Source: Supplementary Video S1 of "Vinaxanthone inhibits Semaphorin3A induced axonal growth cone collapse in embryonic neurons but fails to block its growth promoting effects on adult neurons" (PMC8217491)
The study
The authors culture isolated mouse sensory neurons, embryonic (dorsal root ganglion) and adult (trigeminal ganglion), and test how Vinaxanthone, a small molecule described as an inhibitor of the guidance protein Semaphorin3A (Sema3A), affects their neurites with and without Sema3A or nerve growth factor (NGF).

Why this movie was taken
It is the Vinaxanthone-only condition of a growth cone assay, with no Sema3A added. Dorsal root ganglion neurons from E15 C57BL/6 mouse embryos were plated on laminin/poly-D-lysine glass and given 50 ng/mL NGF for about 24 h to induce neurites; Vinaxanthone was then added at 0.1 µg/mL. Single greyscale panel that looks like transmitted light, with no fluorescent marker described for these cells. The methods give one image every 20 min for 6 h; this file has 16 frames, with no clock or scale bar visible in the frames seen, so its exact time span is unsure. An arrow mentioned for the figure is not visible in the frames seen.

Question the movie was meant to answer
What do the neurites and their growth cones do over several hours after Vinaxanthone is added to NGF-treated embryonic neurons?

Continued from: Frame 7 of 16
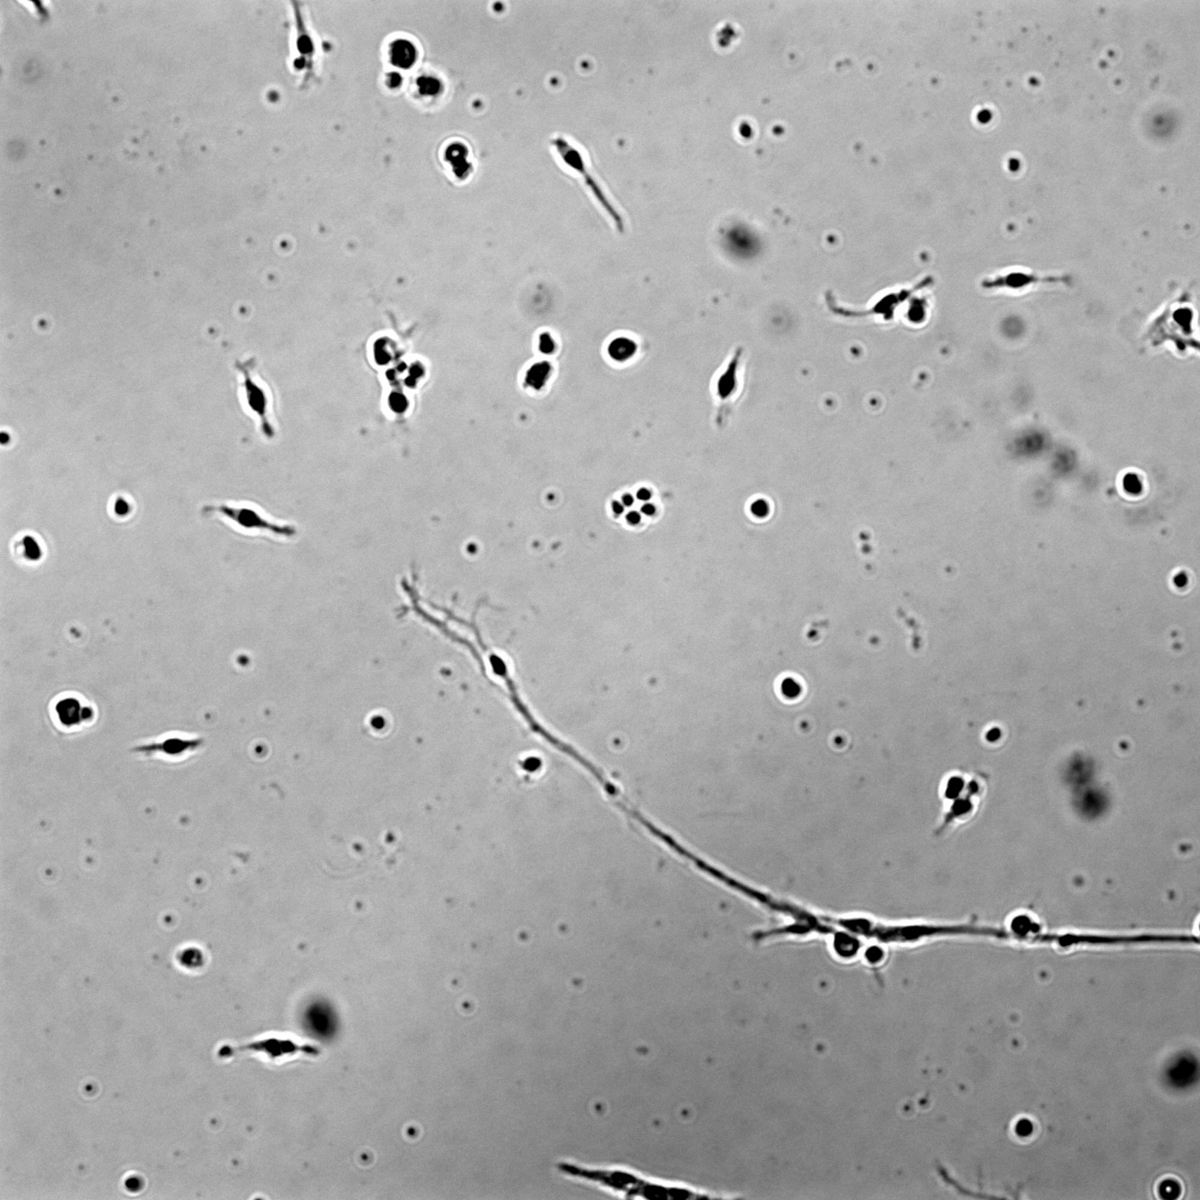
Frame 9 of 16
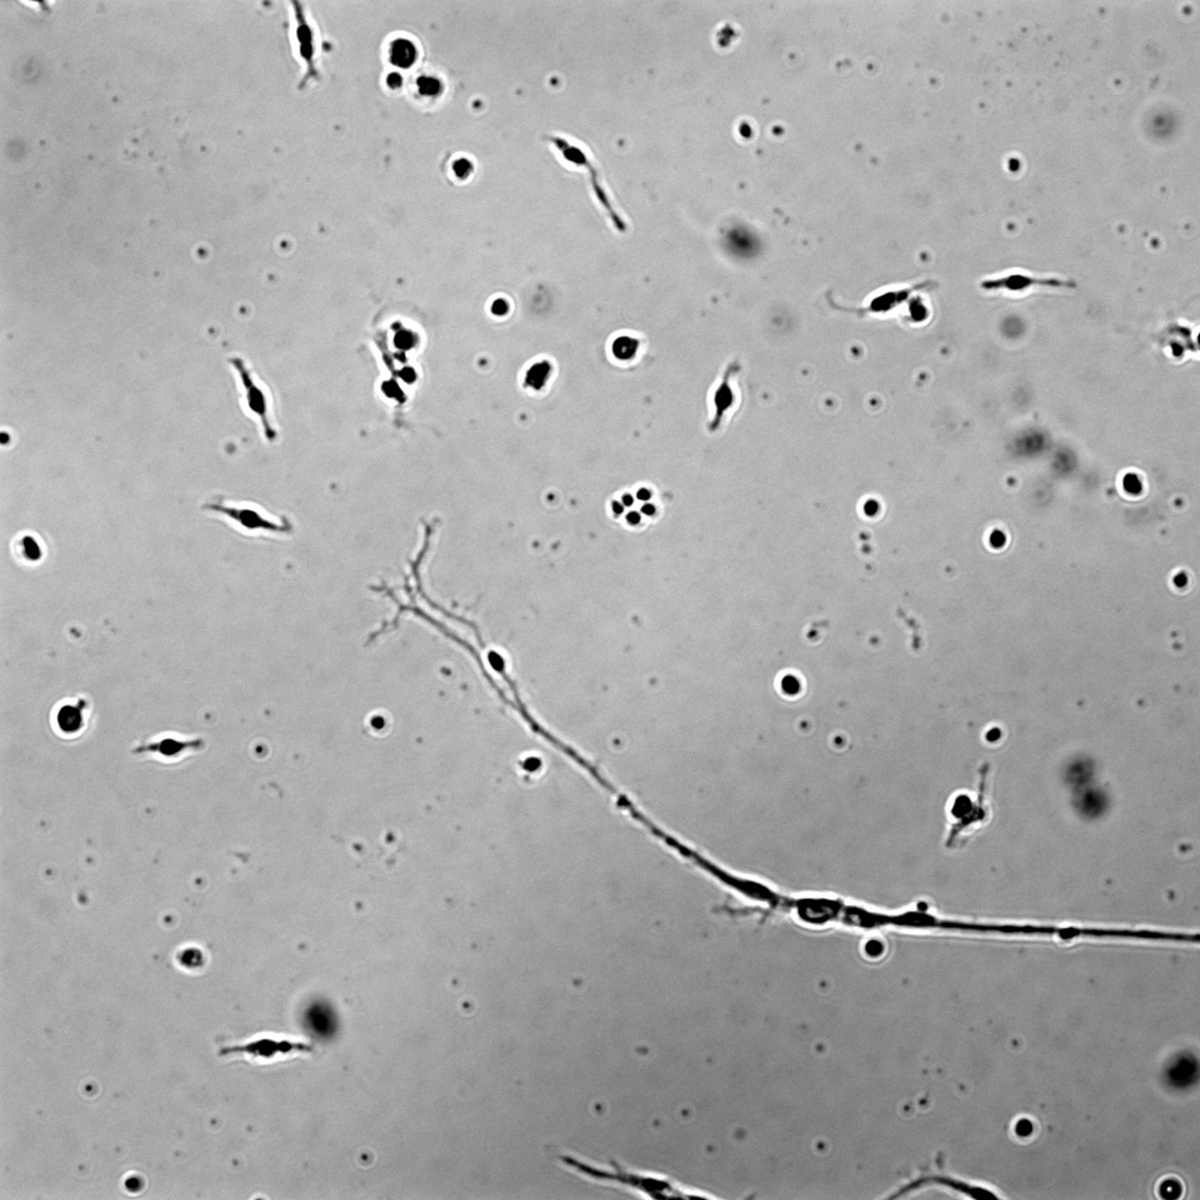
The axon's front now splits into two divergent growth cones. One branch turns sharply away from the shaft's line, lengthening mainly in the first half of the interval and then more slowly; the other keeps the original heading and spreads fine filopodium-like tips. Each traces back to its own strand near the swelling, so these may be two bundled axons separating rather than one bifurcating. Either way, actin protrusion and laminin adhesion probably sustain both, with microtubules following.

At the junction, the dense stub shrinks to thin wisps as a spindle-shaped bulge forms on the adjoining shaft, favouring a glial cell that withdraws its side process and realigns along the axon. Another body appears to move distally along the cable. The junction's bend straightens, suggesting tension, and the varicosity again slips backward.

The supposed second axon at the field's edge is now arched with a dense, thick part, so it may be a migrating cell. Vinaxanthone still permits outgrowth, without proving it promotes it.

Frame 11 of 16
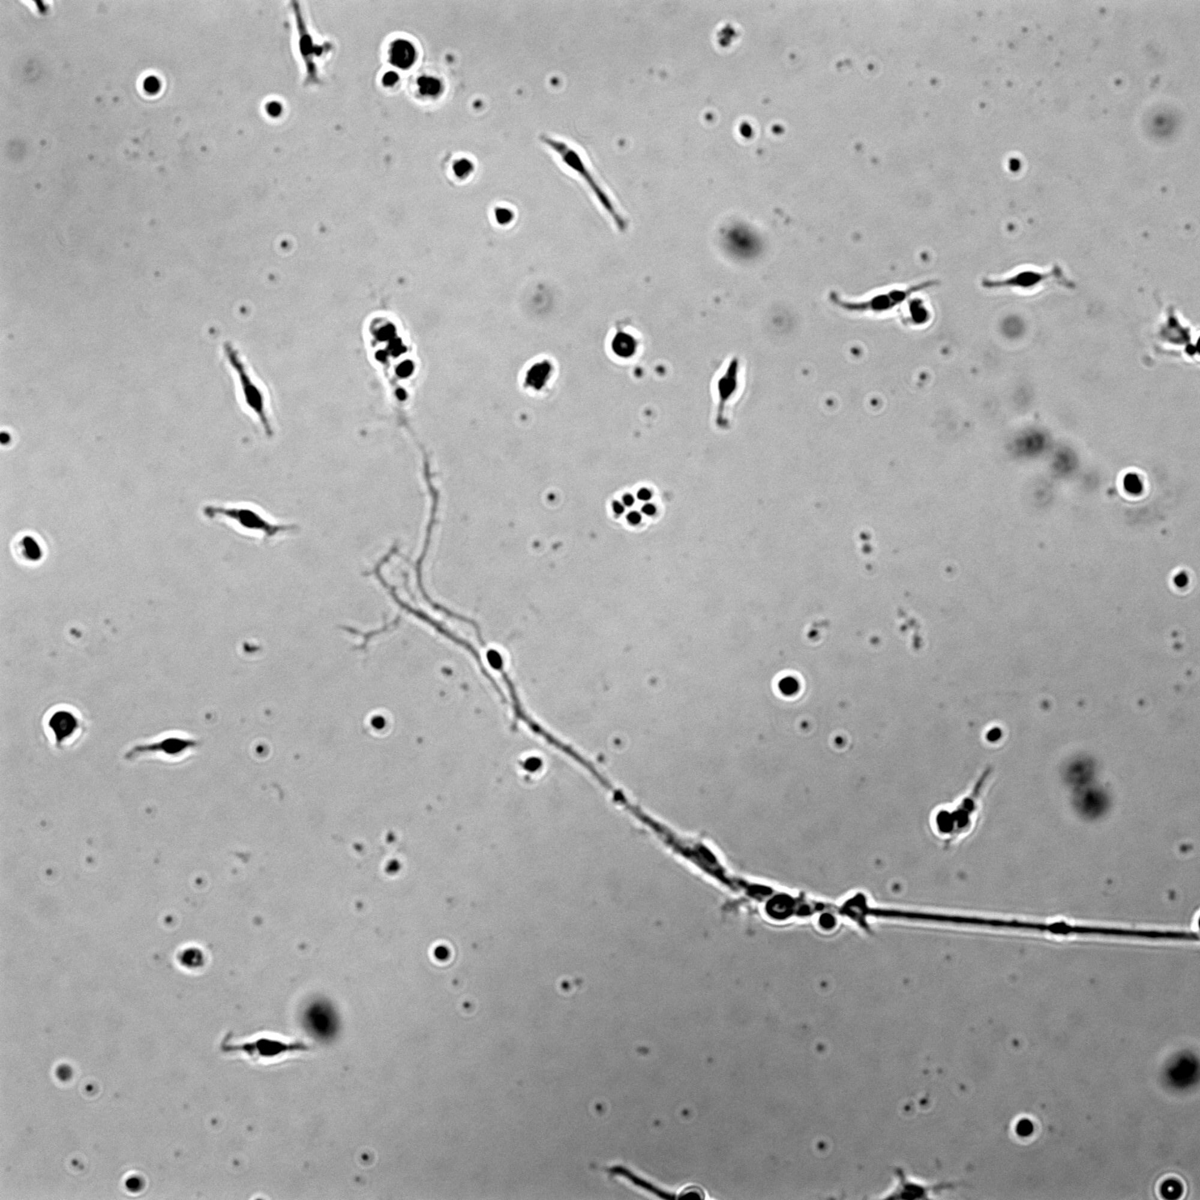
The axon's two fronts now have different fates: one keeps advancing while the other, after an early gain, stalls. The advancing branch gains almost twice as much in the second half of the interval as in the first. Its firm shaft fades into a faint last stretch that meets a lobed cell clump. That clump already had a fine process pointing this way, so the last stretch may belong to the clump, and contact does not prove attraction. Actin protrusion with microtubule consolidation probably drives the advance.

In the other front, one fork stretches early into a longer side twig, then gains nothing and sprouts only a small spur. The advancing branch also puts out a side sprout at its bend, and by the end this sprout meets the stalled front's tip, so the two fronts are linked by a fine arch. Neighbouring axon branches may be adhering there.

Along the cable, the spindle-shaped bulge and several round bodies all move distally, and one body spreads short processes off the shaft. This supports glial cells using the axon as a track. The varicosity now shifts slightly distally, so its earlier backward slips were not a steady trend. The arched object at the field's edge becomes a multi-process body, confirming a motile cell rather than an axon.

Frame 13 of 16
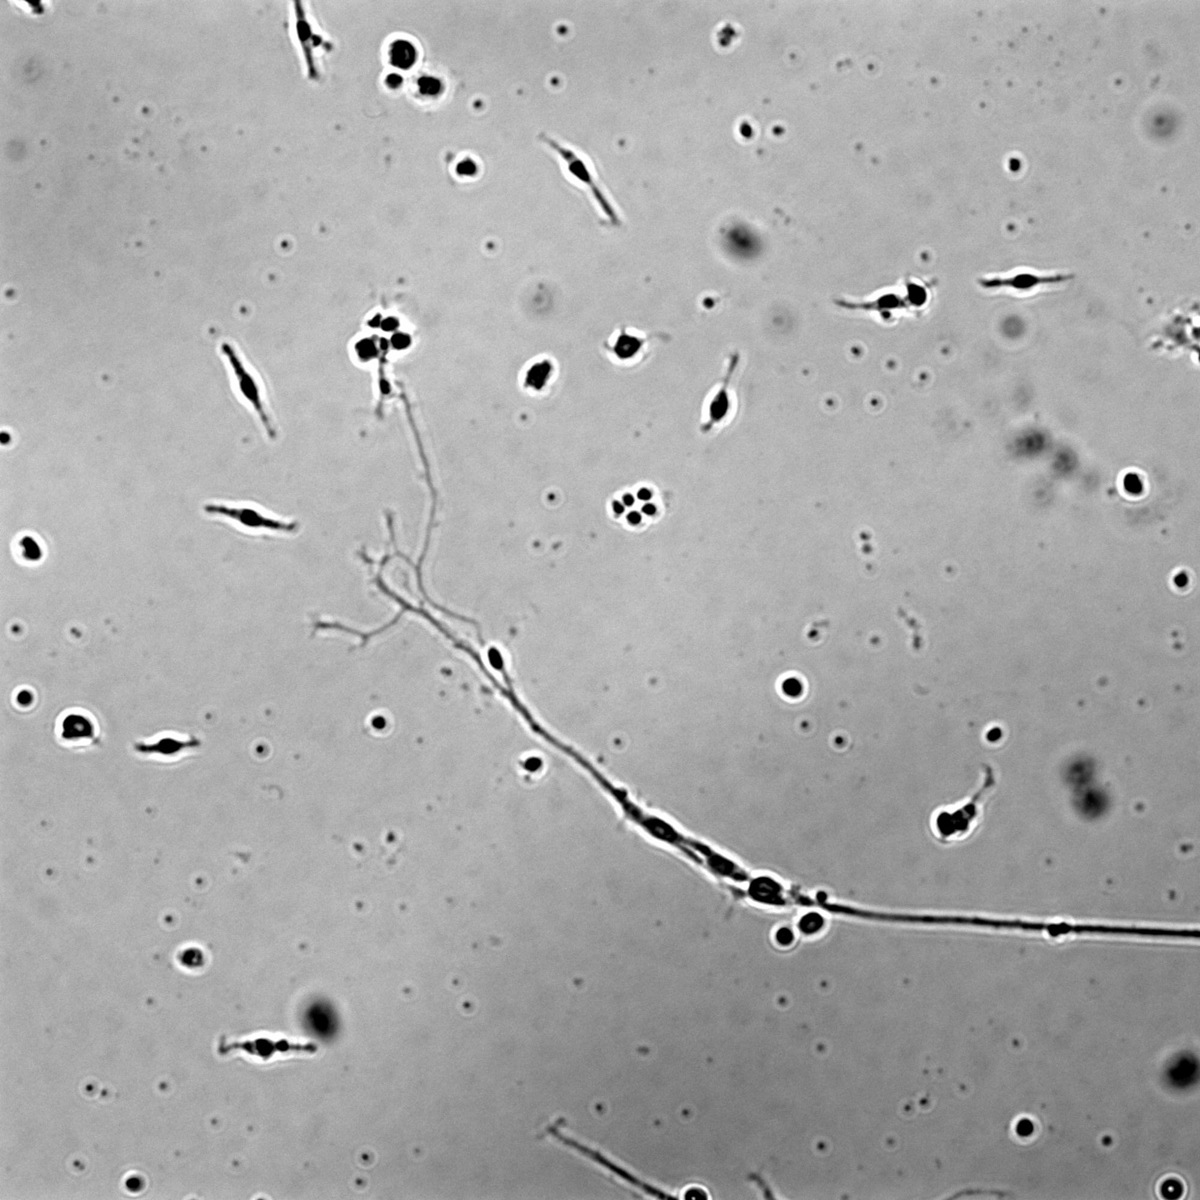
The axon now grows at both fronts: the stalled one restarts and the leading one closes on the cell clump. The side twig lengthens throughout, faster in the second half, ending in a splayed tip while its older spur persists. Around the arch that joins the two fronts, short separate branches open early and one lengthens. New actin protrusions have probably regained traction on laminin, with microtubules perhaps entering the longest twig.

The leading branch loses no pace. Midway its firm, knobbed tip lies just short of the clump, and by the end it lies alongside, next to a separate, thicker process the clump has put out. The earlier apparent contact therefore probably reflected a faint process bridging the gap, with the axon's consolidated shaft arriving later.

Along the cable, the spindle-shaped cell glides distally to the varicosity, with others following in a chain. The splayed body withdraws its processes and rounds up beside the shaft. The cable's kink there smooths out, probably as that cell's pull is released and axial tension acts.

Growth persists without collapse in Vinaxanthone, though pauses and restarts are also expected in NGF alone.

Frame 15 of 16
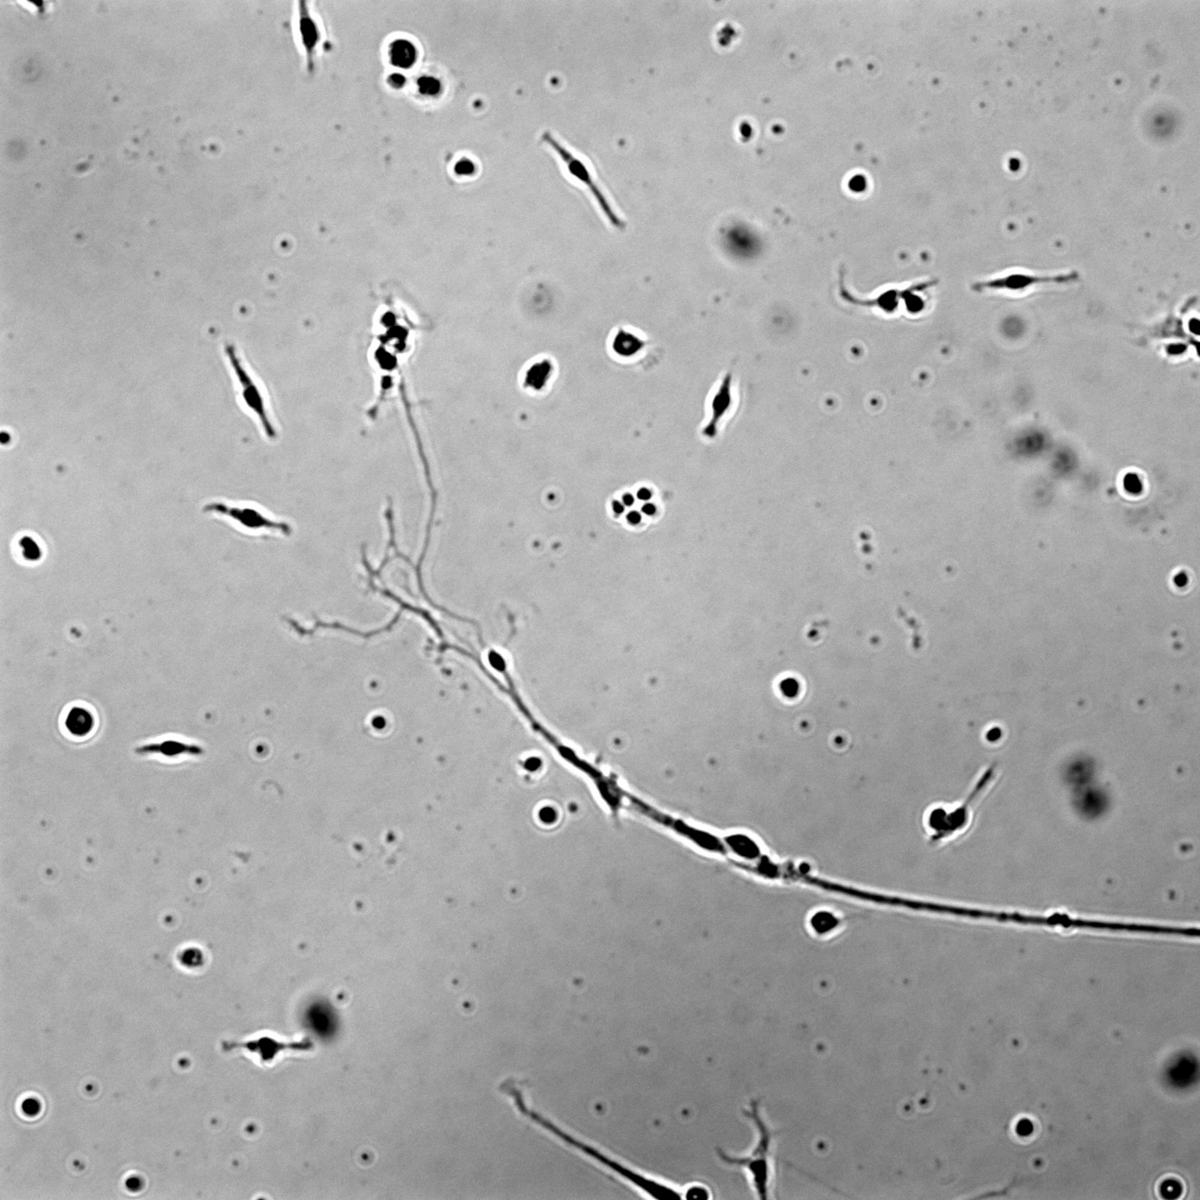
The axon keeps building terminal branches while its longest front has nearly stopped. The once-stalled front's side twig lengthens again and its fork resolves into one process with a beaded, splayed tip, probably as microtubules consolidate one branch and the other is reabsorbed. Its sister branches gain slightly. The leading process gains little beside the clump, which rearranges its own cells and process.

Behind these fronts, the shaft near the swelling sends out fine sprouts on both sides, which could be actin-driven collaterals or tips of follower axons.

On the cable, the chain of cells continues distally: the lead cell draws level with the varicosity, and an elongated dense stretch now lies beyond it, perhaps its leading end or a cell passing. The cable bows inward and its bend flattens, consistent with axial tension plus weaker lateral attachment.

At the field's edge, a thick process with a splayed tip advances steadily. It rises from where a thick spindle-shaped body earlier slid out of view, so it is more likely that cell's leading process than a second axon. The main axon shows no collapse in Vinaxanthone, but this movie alone cannot show enhancement.

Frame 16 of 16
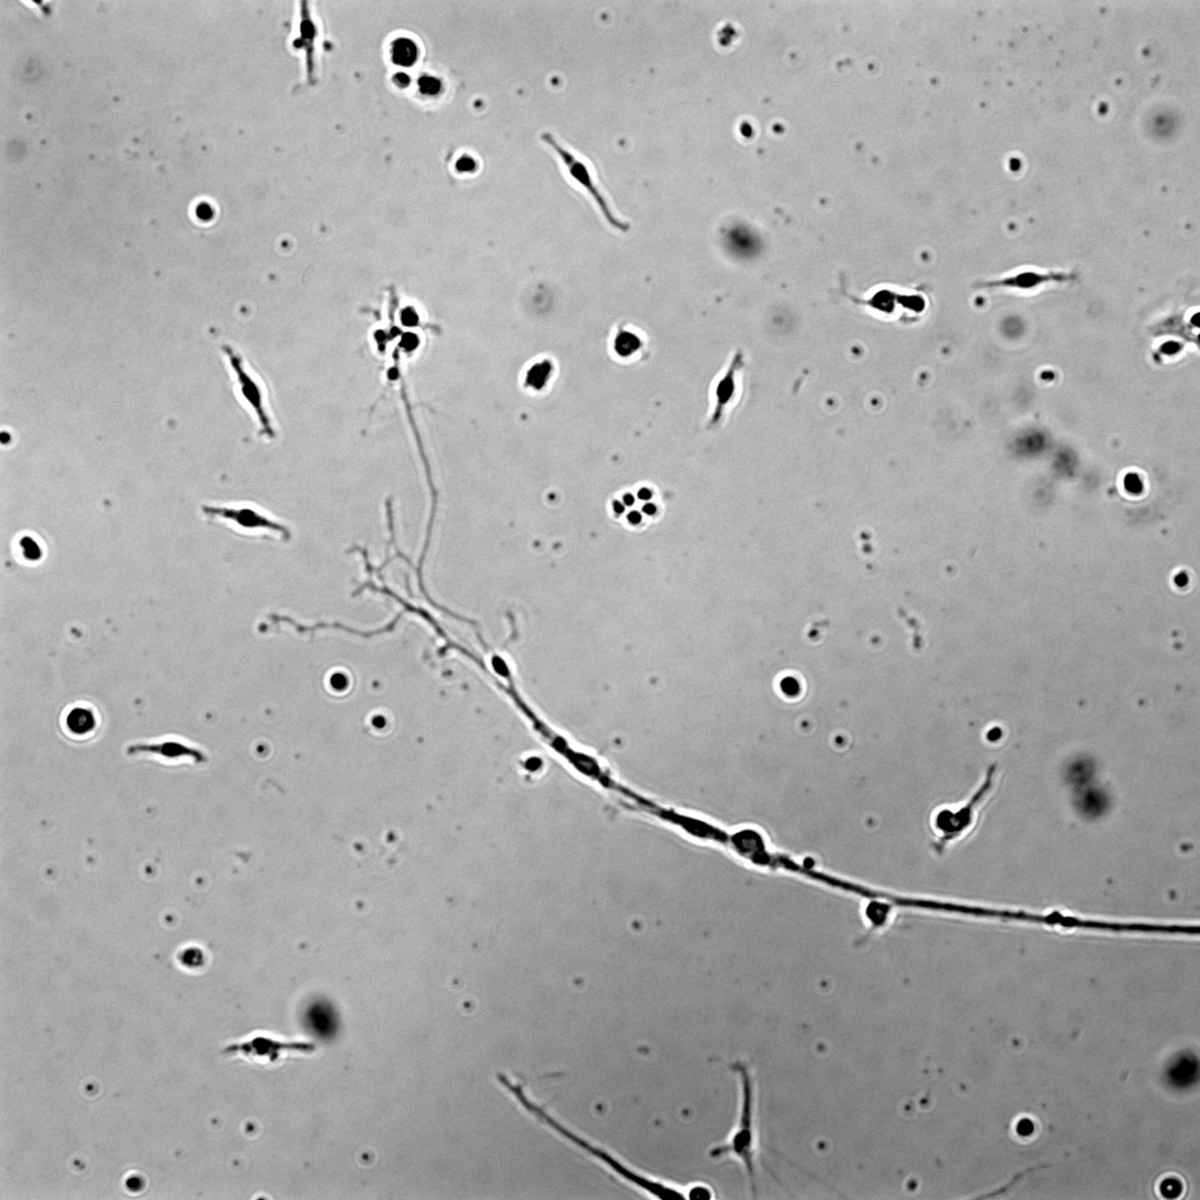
The axon ends the movie still exploring, with growth concentrated in its side twig. That twig extends again, and a round particle that was not there before now lies just beyond its tip; it is probably debris that drifted in, so it need not be a target. The neighbouring curled tip opens into two short forks, where new actin protrusions are probably gripping laminin. The longest process holds its length with fine side filaments near the clump, and the clump's own thicker process has shrunk to faint threads, so the thin shaft beside it persists independently.

On the cable, the lead cell glides further distally and pulls in its side foot, becoming a compact spindle, while the cell behind it rounds up without advancing. This stop-and-go movement fits glial migration along the axon. A round cell, probably the one that had rounded up beside the shaft, now touches the cable where it bends slightly, possibly by attaching and pulling.

At the field's edge, the thick process gains little, while a nearby multi-process cell moves its body forward behind an extended leader.

Over the movie, Vinaxanthone permits net outgrowth and branching without collapse. Whether it enhances growth beyond NGF needs the untreated control.

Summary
NGF sustains these embryonic sensory neurons while their growth fronts grip laminin, extend by actin polymerization and probably consolidate through microtubules. At the stated 20 min interval, which is unsure for this file, the 16 frames span about 5 h. The axon, or bundle of axons, first kept its dense end in place without collapsing while a thin process crept up beside it (frames 2–3, to about 40 min). That process passed the swelling (frame 4, about 1 h), advanced and splayed, and a second strand grew alongside it (frame 7, about 2 h). The fronts then diverged (frames 8–9, by about 2 h 40 min). The leading front kept growing until it lay beside a cell clump (frame 13, about 4 h), more than doubling its length beyond the swelling after frame 8, and then nearly stopped. The other paused around frame 11 and restarted, and its side twig was still extending at frame 16. Meanwhile, probable glial cells glided distally in a chain along the cable, which straightened and shifted sideways, probably under tension.

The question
The movie answers this partly. After Vinaxanthone, the one well-resolved axon system held its place briefly, then advanced, branched and kept exploring. Frames 1–3 show the hold, 4–13 the main advance, and 13–16 continued branching after the longest front stopped. Small twigs and side sprouts retracted or folded away, but no front underwent sustained collapse. In the paper's Sema3A movie, by contrast, axons lose side branches, become beaded and pull back, while its Vinaxanthone-plus-Sema3A movie shows advance and branching like that seen here. Earlier work on embryonic mouse sensory neurons given NGF saw retraction at 30–40 µm/h after Sema3A (PMC5785010). Vinaxanthone at this dose is therefore compatible with net outgrowth. The movie cannot show that Vinaxanthone caused or enhanced growth, or that blocking Sema3A was involved: NGF was given, none of the paper's movies shows NGF alone, there is no pre-drug comparison, and there is essentially one axon. Lamellae and the cytoskeleton are not resolved, so growth cone state is inferred from tip shape and movement.

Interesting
1. Cells travel distally along the cable, as a clear chain in frames 9–16, and the cable they leave behind looks thinner. They are probably Schwann-lineage cells using the axon as a track; I am fairly sure of the migration, less of the identity. Sox10 or S100 labelling with live imaging would test this. Blocking neuregulin/ErbB signalling would test axonal control, but cell death must be blocked too: on sympathetic axons, ErbB inhibition reduced migration only indirectly, and caspase inhibition restored it (PMC3241675).

2. The dense swelling stays in place while one strand emerges from it and another passes beside it (frames 4–16). It could be a stationary cell at which bundled axons part, or a varicosity feeding branches; I am unsure. Nuclear and tubulin staining, with sparse labelling of single axons, would distinguish these.

3. The longest front grows right up to the cell clump and stops once beside it (frames 13–16), while the side twig lengthens. The twig grows no faster after that stop than just before it, which gives little support to branches competing for microtubules and membrane; contact with the clump may restrain the front, though confidence is low from one case. Removing the clump, or cutting the leading process by laser, and measuring sibling growth against uncut axons would test this.

